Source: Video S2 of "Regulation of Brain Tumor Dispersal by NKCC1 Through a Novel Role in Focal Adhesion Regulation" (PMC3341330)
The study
The authors use primary human glioblastoma cells, grown from tumour tissue removed at surgery, to ask whether the ion transporter NKCC1 (it moves Na+, K+ and Cl− across the plasma membrane) has a part in cell migration and invasion, and by what means.

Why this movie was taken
It is part of the description of where NKCC1 is in living cells. NS 318 glioblastoma cells were transfected with NKCC1 fused to EGFP and filmed on a flat surface with a spinning disk confocal microscope, chosen for better spatial resolution than another movie made on a nanopatterned surface. Single panel, greyscale; brightness reports NKCC1-EGFP. No drug or knockdown is mentioned. Scale bar 40 µm. The printed clock runs from 0 to 43 s, about 1 s per distinct frame; a related still figure of NS 318 cells on a flat surface is labelled in minutes (0 to 36 min), so the true time unit is unsure. The coloured 'Time' bar in the corner is not explained.

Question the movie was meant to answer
Where in the cell is NKCC1-EGFP, and does its distribution change as the cell changes shape or moves?

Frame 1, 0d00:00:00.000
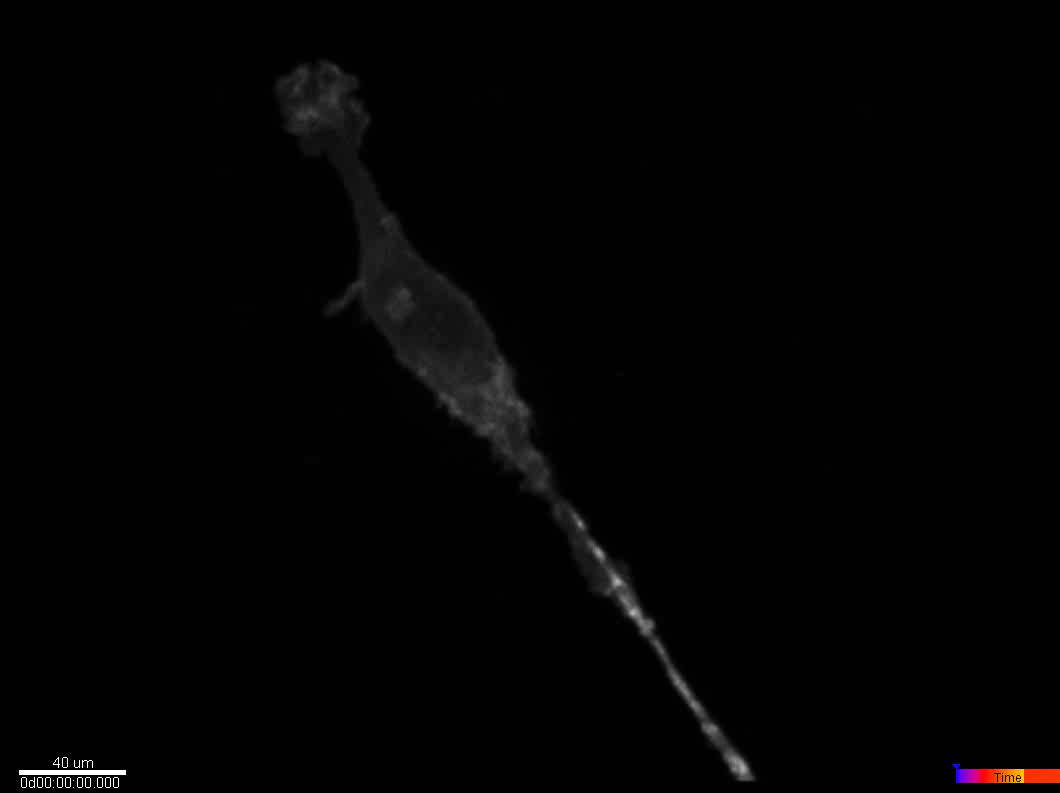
This patient-derived glioblastoma cell is stretched into a spindle at least 300 µm long, and NKCC1-EGFP shows where it holds the transporter. NKCC1 normally carries Na+, K+ and Cl− inward together, using the Na+ gradient maintained by the Na+/K+-ATPase. Water follows, so the cell can regain volume; in other glioma cells NKCC1 largely drives this recovery after shrinkage [PMC3936893]. The movie asks whether NKCC1 stays evenly spread or shifts as processes extend, ruffle or retract.

At the start, NKCC1-EGFP is already uneven. The cell body is dim, with a darker oval that is probably the nucleus. The short, thick process ends in a broad, folded tip with moderate signal, resembling a ruffling lamella. The opposite process is long and thin and carries the strongest signal, in streaks and beads along its shaft as far as the field edge, which cuts it off before its true end; the cell surface near its base is rough and folded. Those bright spots could be concentrated transporter or vesicles, but closely packed membrane in a narrow process would also brighten it, and there is no general membrane marker to separate these. Shape suggests the ruffled end leads and the thin one trails, but one frame cannot establish direction.

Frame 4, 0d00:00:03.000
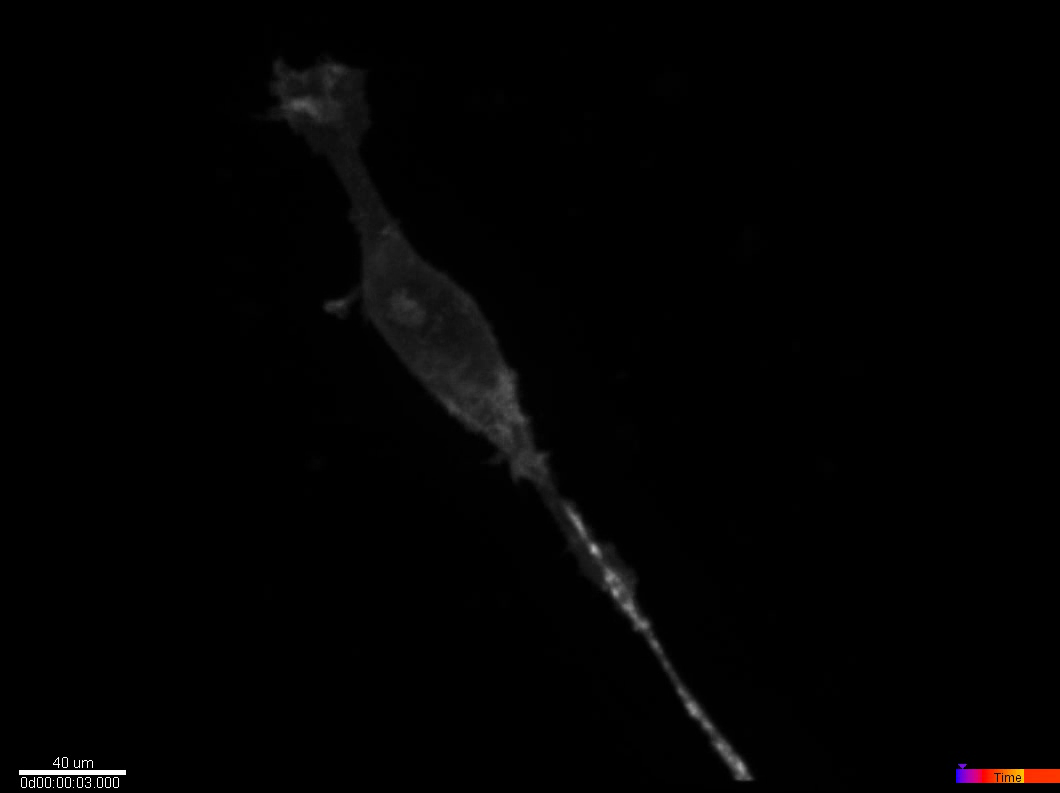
The cell is remodelling its membrane at both ends without moving its body, and NKCC1-EGFP follows the moving folds. At the broad tip, the compact crumpled pad opens into a flatter, spikier sheet, and the signal gathers into a bright ridge across it. Actin polymerisation probably drives this; the ridge may be a ruffle folded back on itself, doubling the membrane, or locally concentrated NKCC1.

The small side process swells into a knob at its end, the flank near the base of the long process smooths, and a thin veil on that process repeatedly changes outline. This veil stays dim while the streaks beside it remain bright and largely in place, so the strong signal there belongs to a more stable part of the process than its ruffling edge.

Edges shift by several micrometres between frames. Lamellae in other cells usually move micrometres per minute, so the clock's "seconds" probably stand for minutes. No net migration is visible yet.

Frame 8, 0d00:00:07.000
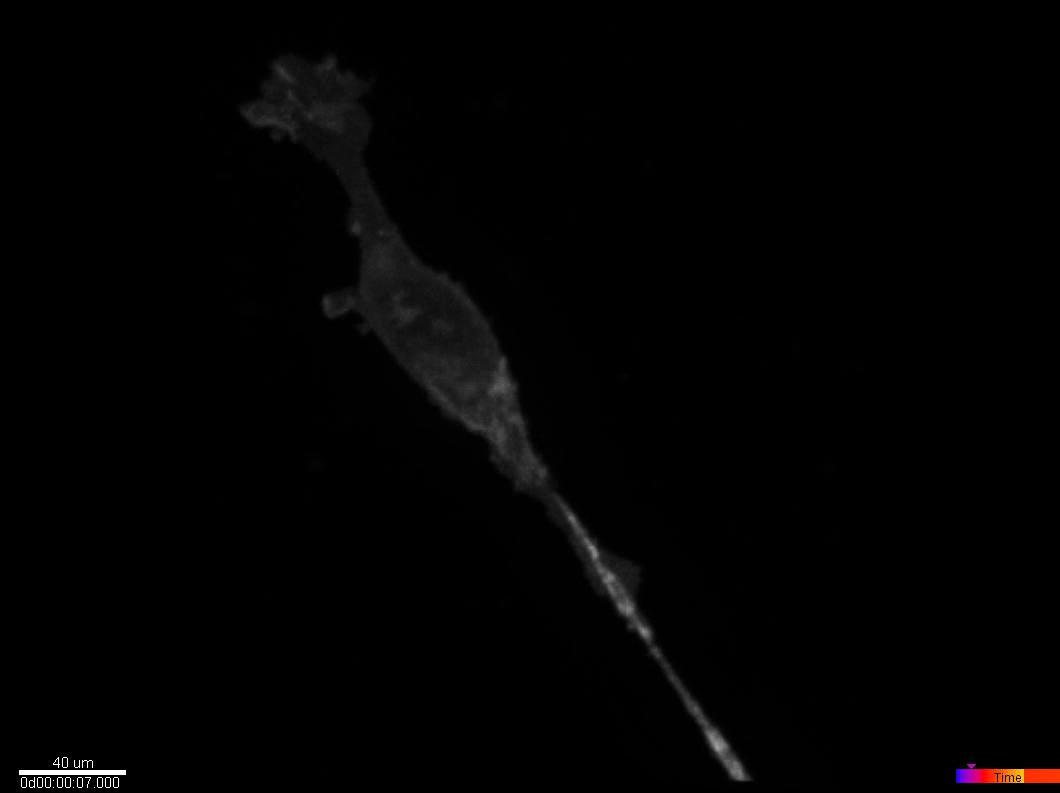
The cell keeps probing with its broad end while its body stays in place. There, the single ridge breaks up into several smaller, fainter ruffles, a lobe pushes sideways by roughly 10 µm, and the sheet's area grows by about a fifth. The NKCC1-EGFP ridge vanishes as the sheet reshapes, which favours folded membrane over a lasting transporter cluster, though local delivery and removal remain possible.

The small side process thins, then broadens into a club with a brighter rim and a dimmer centre. That pattern fits NKCC1-EGFP in the plasma membrane around cytoplasm, perhaps in a small curled ruffle.

On the long process, the ragged veil gives way to a smooth, dim fan on one side, probably actin-driven. The streaks beside it persist but look less beaded. The process runs out of the field, so whether its end advances or retracts cannot be judged.

In the body, a rounded bright patch becomes irregular and a fainter second patch appears. These may be internal membranes, such as Golgi, or folds over the nucleus.

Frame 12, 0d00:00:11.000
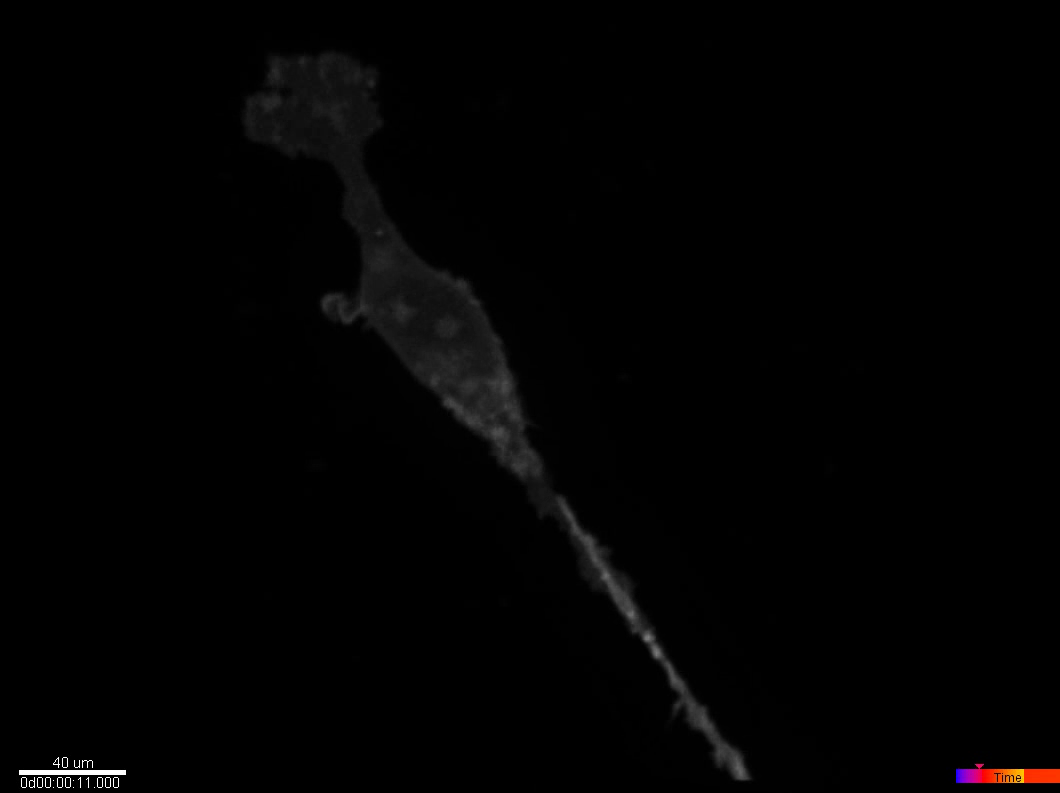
The cell now spreads its broad end into a thinner, two-lobed sheet, about a fifth larger in area. The crumpled tip persists at first, then opens quickly, and its NKCC1-EGFP ridges give way to a dim, nearly even signal. This strengthens the view that the earlier bright ridges were mostly folded membrane. The side process curls into a hook with a bright rim, consistent with transporter in the plasma membrane.

On the long process, the smooth fan collapses almost at once, and ragged veils then form, first mainly on the opposite side. Spikes also appear on the far shaft, so the supposed tail is still protrusive. The streaks nearer the body narrow and lose roughly a quarter of their signal while the body loses only about 4%, so bleaching alone does not explain it; over the same interval parts of the far shaft broaden and gain signal. Membrane is probably being rearranged along the process, though focus could contribute. Near its base, the signal becomes more granular, suggesting small surface folds or vesicles.

Two patches persist within the dark, probably nuclear oval and look rounder, making transient surface folds less likely; nuclear-envelope infoldings or nucleolus-associated signal are possible. The body still does not advance.

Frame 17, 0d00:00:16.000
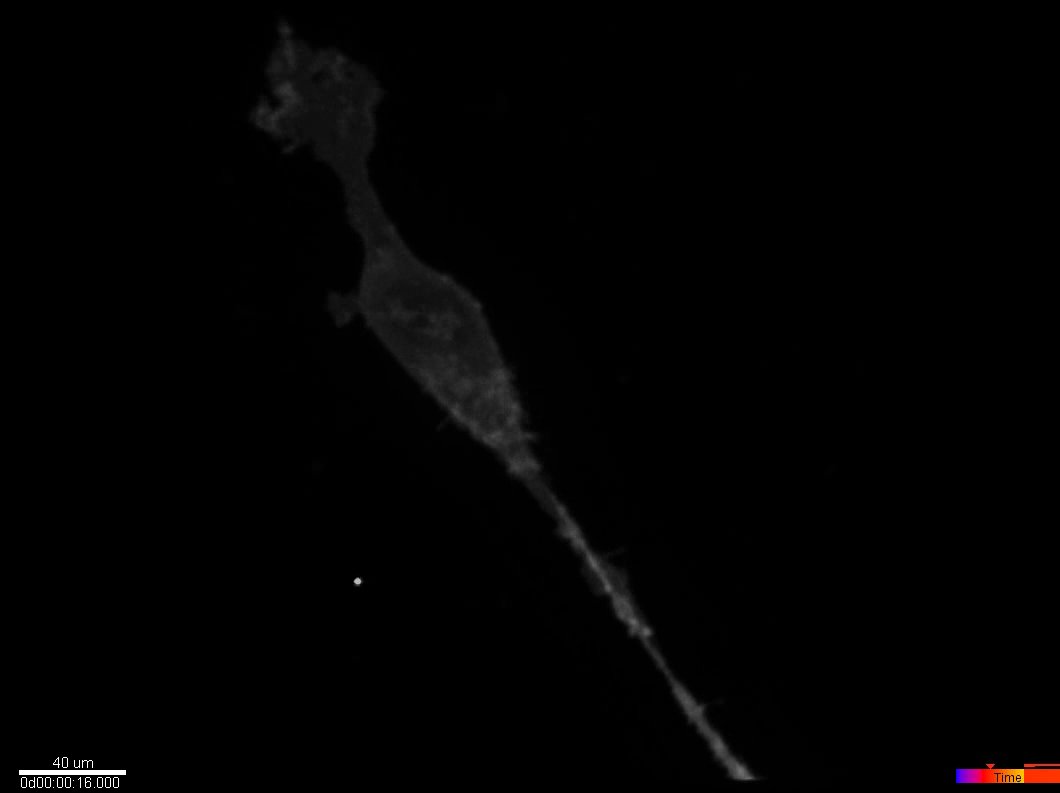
The cell turns its spread broad end back into a ruffling one. The smooth two-lobed sheet first curls at its margins, then pushes out finger-like lobes, the furthest reaching at least 13 µm beyond the earlier edge and touching the field edge before it draws back. NKCC1-EGFP brightens where the side margin curls and crumples, while the flatter sheet behind stays dim, again fitting stacked membrane better than a fixed transporter domain. The hooked side process shortens to a stub and then regrows as a small ragged pad.

Along the long process, the veils shift and partly recede, and thin, dim spikes, probably filopodia or retraction fibres, project from it and from the tapering body. A spiky swelling on the far shaft moves outward, away from the body, by about 10 µm; it resembles the growth-cone-like actin waves that travel along neurites at 2–3 µm/min [PMC5741660], but no actin is labelled. The central streak persists but weakens and looks less beaded, perhaps through membrane rearrangement, bleaching or focus.

The two patches over the nucleus change into irregular streaks, weakening my nucleolar suggestion and making folds or internal membranes plausible again. The body has not advanced. The field edge cuts off the long process, so I cannot judge whether its true end retracts.

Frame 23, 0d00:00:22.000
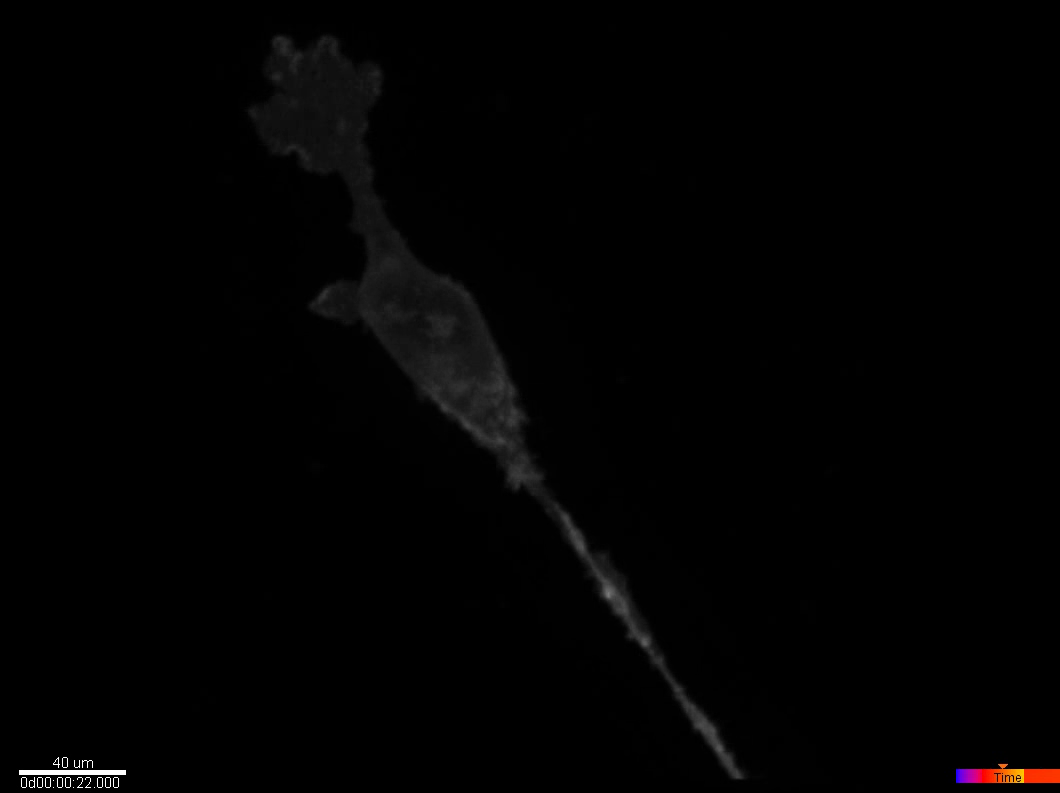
The cell is spreading its broad end sideways and back toward the body rather than forward. Spiky fingers and a briefly curled side margin come first; the crumpled side then opens into a smooth, rounded lobe, leaving a flat, scalloped sheet. NKCC1-EGFP again dims where the sheet flattens and marks thin rims where its edges curl, including a new curl at the rear margin. This is probably actin-driven protrusion whose poorly attached edges lift and fold back.

The side process shows the same cycle in miniature. Its ragged pad rounds into a bright loop with a dark centre, fills in, then extends as a pointed veil about 20 µm long. The loop is probably a curled ruffle; a cup able to engulf fluid is possible, but I see no vesicle released.

Short spikes come and go near the base of the long process, whose central streak persists with one brighter bead. The patches over the nucleus also persist, one more compact, still of uncertain origin. The body has not advanced, so this remodelling is not yet producing net migration.

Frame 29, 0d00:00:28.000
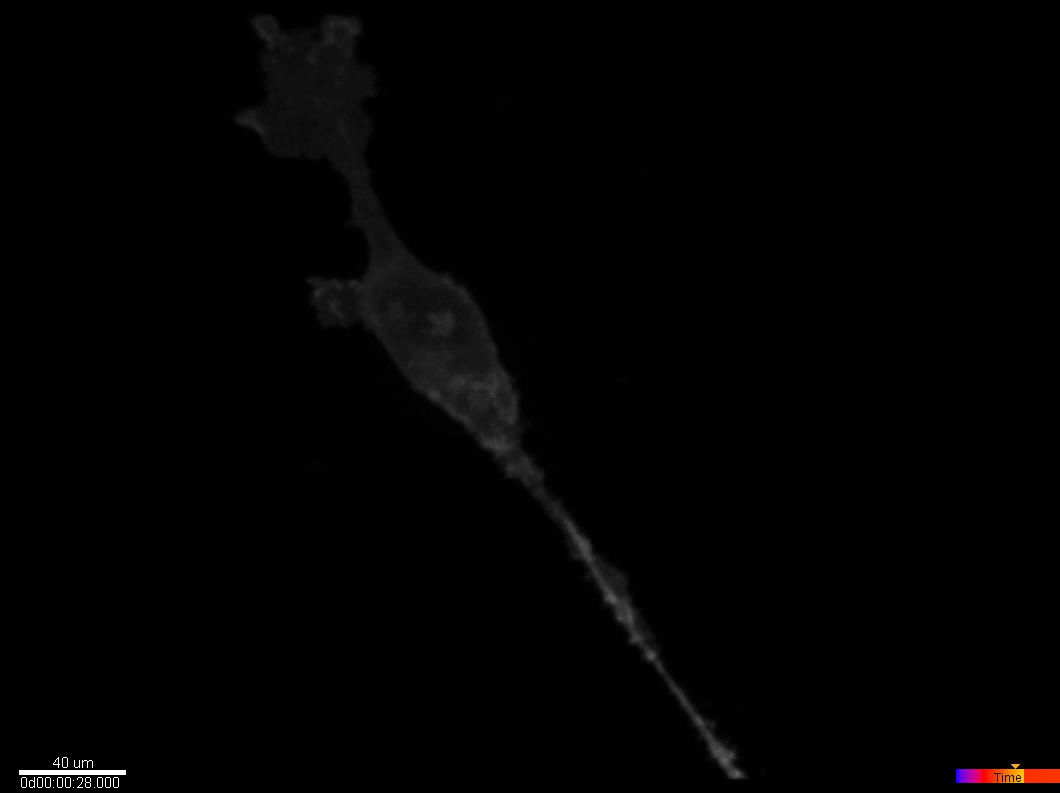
The cell now pushes its broad end forward, away from the body, which is the best support so far for calling it the leading end. Its front extends at least 8 µm, until its corners meet the field edge, and the sheet's area grows by about 12%. The rear margin mainly gives up the small lobe it had pushed out at 22 s, so the sheet enlarges forward rather than shifting as a whole. The nuclear region stays put: the front extends, but the body has not been pulled after it.

The advance is uneven, probably because actin-driven lobes repeatedly lift, curl and re-spread. NKCC1-EGFP outlines curled lobes at the two front corners and a folded point at the side, but forms no lasting band along the leading edge. The side process loses its pointed veil and becomes a ragged pad with bright inner folds.

On the long process, a dim fan grows again beside the thinner, persistent streak. A spiky swelling on the far shaft moves roughly 12 µm further from the body, and a bright bead nearer the fan drifts about 5 µm the same way. The first probably travels along the membrane like a wave; the second suggests the shaft itself is being stretched outward. The larger patch within the nuclear oval keeps its place, so a nuclear-envelope infolding or nucleolus-associated signal again seems plausible, though membrane above or below the nucleus is not excluded.

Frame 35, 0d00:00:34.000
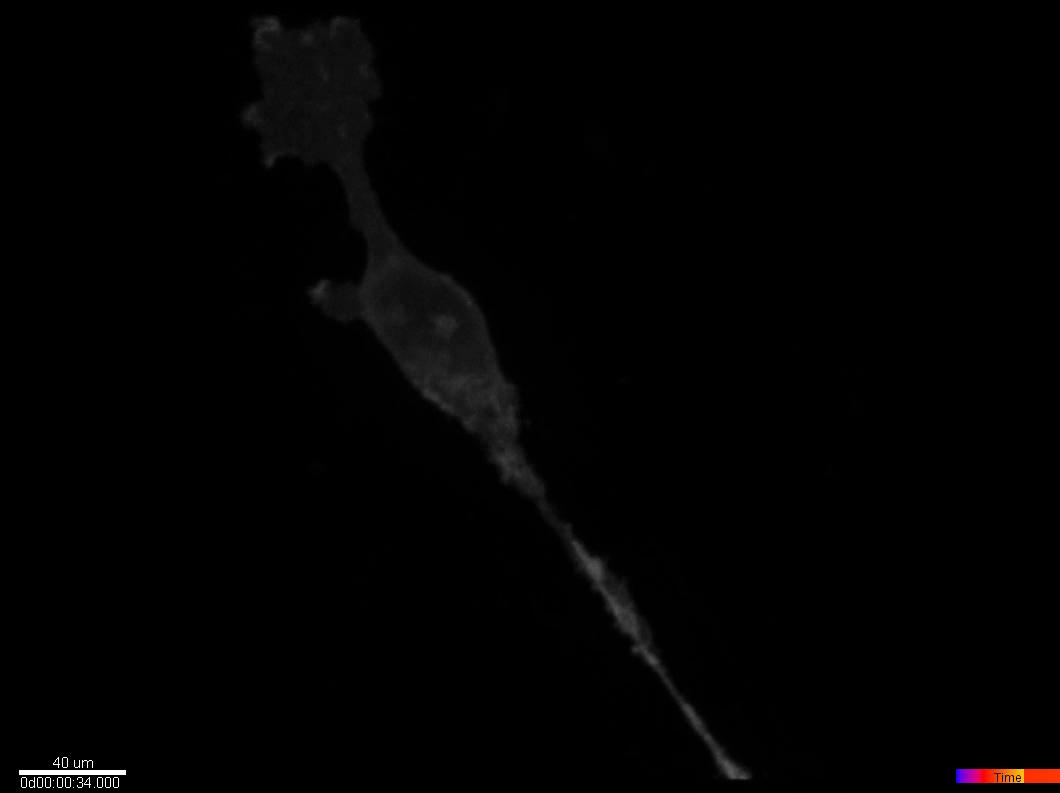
The cell keeps enlarging its broad end, by about a tenth in area, while the edge folds and re-spreads. The two front corners curl into loops brightly rimmed by NKCC1-EGFP, then partly open into a squarer, dim sheet. The rear margin spreads up to about 5 µm back toward the body and then partly withdraws, leaving one pointed corner. The front is cut off by the field edge throughout, so whether it still advances is hidden.

The side process repeats this cycle: its folded pad smooths into a dim lobe, then regains a bright crumpled cap at its tip. Rapid loss and return of signal with folding again favours membrane geometry over a stable NKCC1 domain.

On the long process, the dim fan lasts for most of the interval, then narrows abruptly into a brighter, ragged strip along the streak, probably as its membrane folds back. The stretch of shaft nearest the body loses about a third of its signal, so the bright streak now begins farther out, and the bead beyond the fan drifts another 4 µm outward. This fits a shaft being pulled thin near the body. The far shaft loses several spikes and looks smoother. The larger patch within the nuclear oval stays put, and the body does not advance.

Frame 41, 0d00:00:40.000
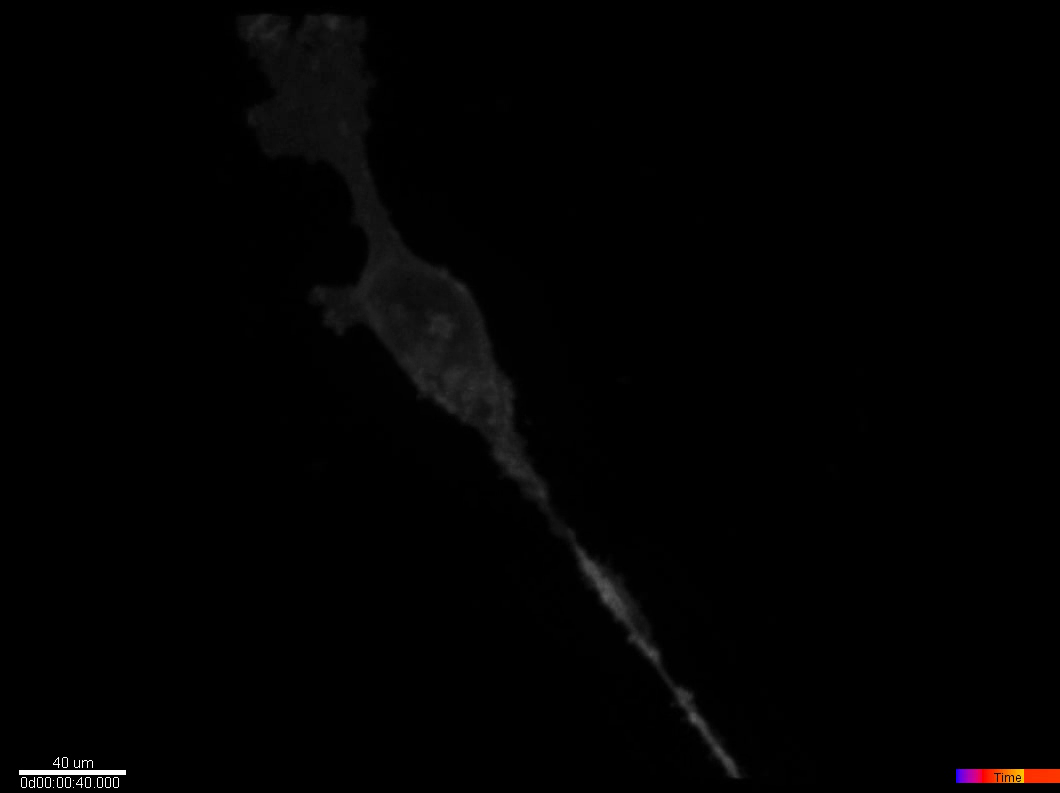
The cell is still reshaping its edges at both ends rather than migrating. At the broad end, the squarish sheet splits into two front lobes with a notch between them, and its side margin draws in behind one lobe. NKCC1-EGFP brightens where these lobes crumple and stays dim in the sheet behind. The rear margin loses its pointed corner and shifts forward only about 2 µm, and the front is cut off by the field edge, so any advance is hard to judge.

The far shaft, smooth a moment ago, thickens and then forms a bright knot with a spike projecting from it. The spike is gone a frame later; the knot fades in place, and a second, spiky thickening appears about 10 µm nearer the body. Either part of the swelling has moved inward or a new ruffle has formed there. The bead beyond the fan also reverses, moving about 3 µm back toward the body, so the outward stretch of the shaft has probably relaxed. The dim fan beside the streak re-forms.

The side process trades its bright cap for a dimmer, forked pad, again consistent with unfolding membrane. The nuclear region and its patch stay put.

